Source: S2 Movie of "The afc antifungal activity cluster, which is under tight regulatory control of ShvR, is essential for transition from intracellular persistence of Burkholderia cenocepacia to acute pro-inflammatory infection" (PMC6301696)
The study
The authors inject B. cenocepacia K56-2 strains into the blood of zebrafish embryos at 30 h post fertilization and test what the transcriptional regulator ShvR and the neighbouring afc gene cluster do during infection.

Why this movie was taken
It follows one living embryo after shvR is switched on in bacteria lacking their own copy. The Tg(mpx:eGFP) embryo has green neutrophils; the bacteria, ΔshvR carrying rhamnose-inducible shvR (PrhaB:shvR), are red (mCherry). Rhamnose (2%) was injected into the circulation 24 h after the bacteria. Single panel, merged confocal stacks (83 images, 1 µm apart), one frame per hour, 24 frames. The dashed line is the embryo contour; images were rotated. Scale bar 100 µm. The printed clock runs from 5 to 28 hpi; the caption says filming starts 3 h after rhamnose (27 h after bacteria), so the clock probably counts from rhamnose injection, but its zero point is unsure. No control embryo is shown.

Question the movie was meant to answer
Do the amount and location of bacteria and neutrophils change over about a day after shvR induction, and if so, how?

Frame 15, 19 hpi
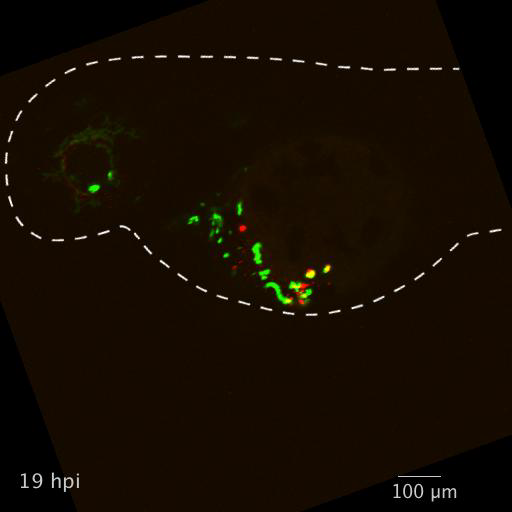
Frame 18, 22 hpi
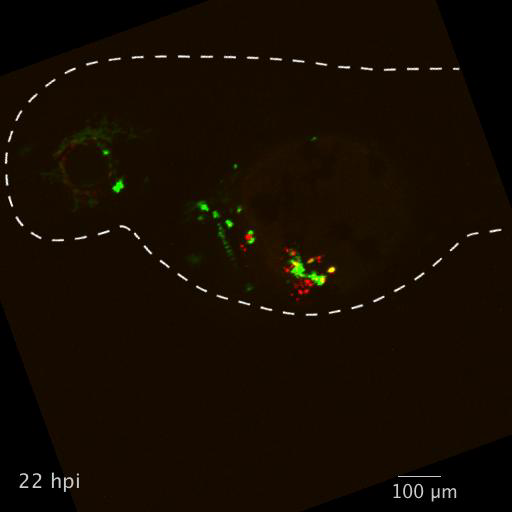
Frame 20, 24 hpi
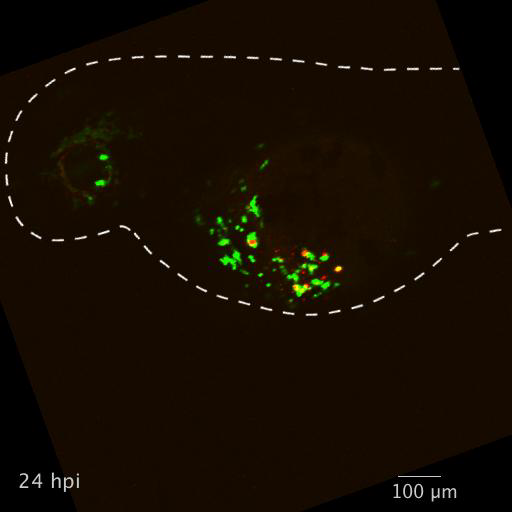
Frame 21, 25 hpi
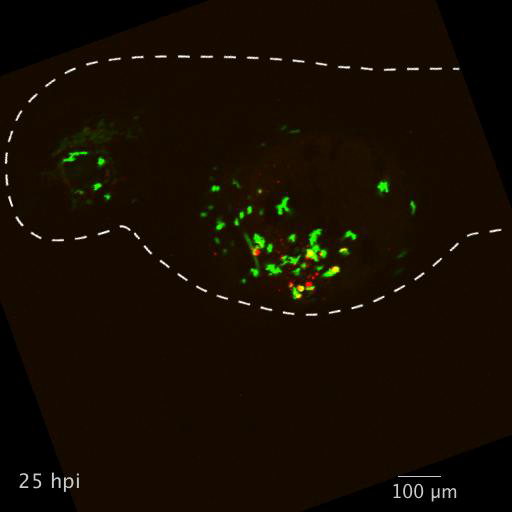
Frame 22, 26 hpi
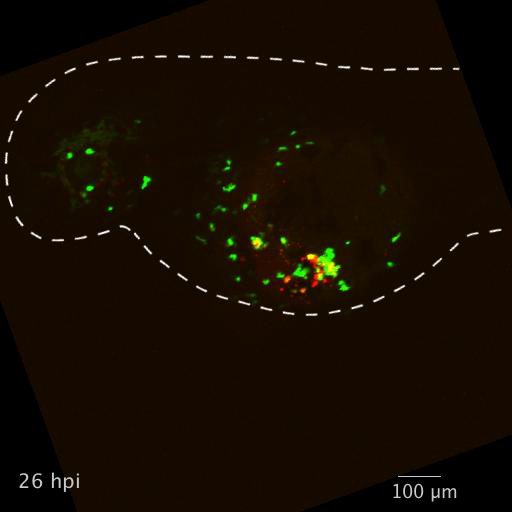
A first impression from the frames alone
Bacteria break into many roughly cell-sized units hours before total signal rises. Seen: the core splits into lobes and mCherry-only fragments from 17 hpi, and fragments are widespread by 22 hpi, whereas the strong mCherry rise comes mainly after 24 hpi. Many late fragments are small and rounded. Inference: redistribution among new hosts or niches may come first and permit growth, rather than growth bursting the focus. A compact core saturates pixels and can hide earlier growth, so the order is suggestive only.

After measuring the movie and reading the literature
A bacterial clump breaks up with little brightening
In the one zebrafish embryo filmed, a compact clump of bacteria broke up over several hours into about a dozen small rounded pieces while its measured glow rose only slightly, but the video cannot show whether spreading came before growth or allowed it.

The claim that the bacterial clump breaks up hours before signal rises is not established. In the one embryo filmed, piece number and measured red signal leave their earlier range at the same time, about 19-20 hpi, and whole-field onset fits both fall at 18 hpi. The tests that would decide the order and its cause (unclipped 3D stacks, a macrophage reporter, an uninduced movie, more embryos) cannot be run here.

What is seen is a real break-up. The main focus averages 5.3 red pieces at 8-16 hpi, 9.8 at 17-24 and 16.8 at 25-28 hpi; a stricter count gives 4.2, 8.0 and 14.2. The focus radius nearly doubles. Neutrophil-rich tissue away from the focus yields few false pieces. The process is gradual: lobes exist by 8-12 hpi, 18 hpi falls back, and the clear step is 20-22 hpi. The share of red signal outside neutrophils peaks at 22 hpi but falls back until 28 hpi.

The imbalance is also real: pieces rise about 1.9-fold at 17-24 hpi, signal only 1.27-fold, with most brightening from 25 hpi. In a clip-matched simulation, splitting a tight clump at constant content raises measured signal 1.28-fold by unmasking hidden bacteria. So the early rise needs no growth, and its coincidence with break-up is expected. The same simulation argues against a hidden doubling at 8-16 hpi, when signal and footprint are flat. Both inferences assume fixed packing density. The simulation also warns that crowding undercounts tight pieces, so some apparent new pieces may only be old ones moving apart.

The best reading is the known infection-site cycle. Wild-type K56-2 forms sites of local dissemination and repeated intracellular replication, with neutrophils wrapping infected cells and degranulating beside them. The source paper notes that multi-cell sites can arise from single macrophages even without shvR, by an unknown mechanism. Its Fig 5A shows compact clusters early and many rounded bodies at 44 h; CFU exceed PBS significantly only at 72 hpi. It never plots the order.

That spread can enable growth is known elsewhere: Salmonella without SPI-2 fills phagocytes without dispersing, and Listeria sustains replication by entering fresh cells. What remains new is an hourly trace of one focus. A dispersal-first role for ShvR is a hypothesis to test on the authors' five time lapses.

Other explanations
1. Pieces or infected cells that were already there move apart, with no new hosts (about 25%). FOR: lobes at 8-12 hpi; in the simulation five true tight pieces are counted as only 2.7-2.8 and ten spread pieces as 7-9, so crowding exaggerates the fold rise; counts swing from 16 to 11 and 9 to 4 between hours. AGAINST: counts keep rising to 21 by 28 hpi, when signal also rises; this too could be growth.
2. Growth first, hidden in the clipped core, then bursting (about 15%). FOR: 19-35% of focus signal is clipped at 8-16 hpi; density can rise unseen. AGAINST: core footprint flat over 8-16 hpi (rho -0.12, p=0.76), and the sum is flat (51k at 8, 51k at 16 hpi), whereas simulated doubling in place raises it 1.4-1.5x with clip share roughly doubling or reaching 0.6 (gain 250-300).
3. Focus, projection or compression artefact (about 5%). FOR: frame 14 is dimmer and softer. AGAINST: the trend persists over 10 frames and neutrophil-rich tissue gives few false pieces.
Neutrophils breaking up the clump is a mechanism, not excluded: green area and count correlate over all frames (rho 0.47, p=0.02) but not within 17-28 hpi (0.38, p=0.23).

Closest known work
NEAREST: PMC5501683 (opened). Same host, species and group; wild-type K56-2 infection sites described as local bacterial dissemination with repeated intracellular replication and neutrophils around infected cells. What is left as new: only an hourly piece-count and signal trace of one focus after shvR induction.
PMC6301696 (source, opened): same experiment; reports local spread and later burden, not the order.
PMC5657826 (opened): several cycles of intracellular replication and local dissemination before systemic spread.
PMC3516571 (opened): Salmonella SPI-2 mutants in mice grow dense inside phagocytes but do not disperse; wild-type net growth coincides with dispersal to new cells. Same logic, different organism, no live imaging of a focus.
PMC11838505 (opened): Listeria spread to fresh cells bypasses nutrient limits; tests the proposed causal idea in epithelial culture.
PMC4779130 (opened): mycobacterial granulomas expand when macrophages scavenge dying infected cells.
PMC2849400 (original zebrafish model): tried, not available.

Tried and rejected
Dating count before sum by whole-field hinge fit and by first sustained exceedance: no lead of hours. Circular-shift step test: p=0.06, its floor, for both measures. First simulation from a single core: peak counts unreliable on clipped plateaus; replaced by a clip-matched one with prominence counts. Connected components: same direction, not significant. Frame-wise rank tests (p=0.007 count, 0.006 sum for 17-24 against 8-16 hpi) treat consecutive frames as independent and are not relied on. Neutrophil area as driver within 17-28 hpi: not significant. Rising red-only share as steady evidence: rejected, it falls back at 23-27 hpi. S1 Movie as control: unsuitable. Seven literature searches found no report of dispersal before growth in this infection; that is not proof of absence.

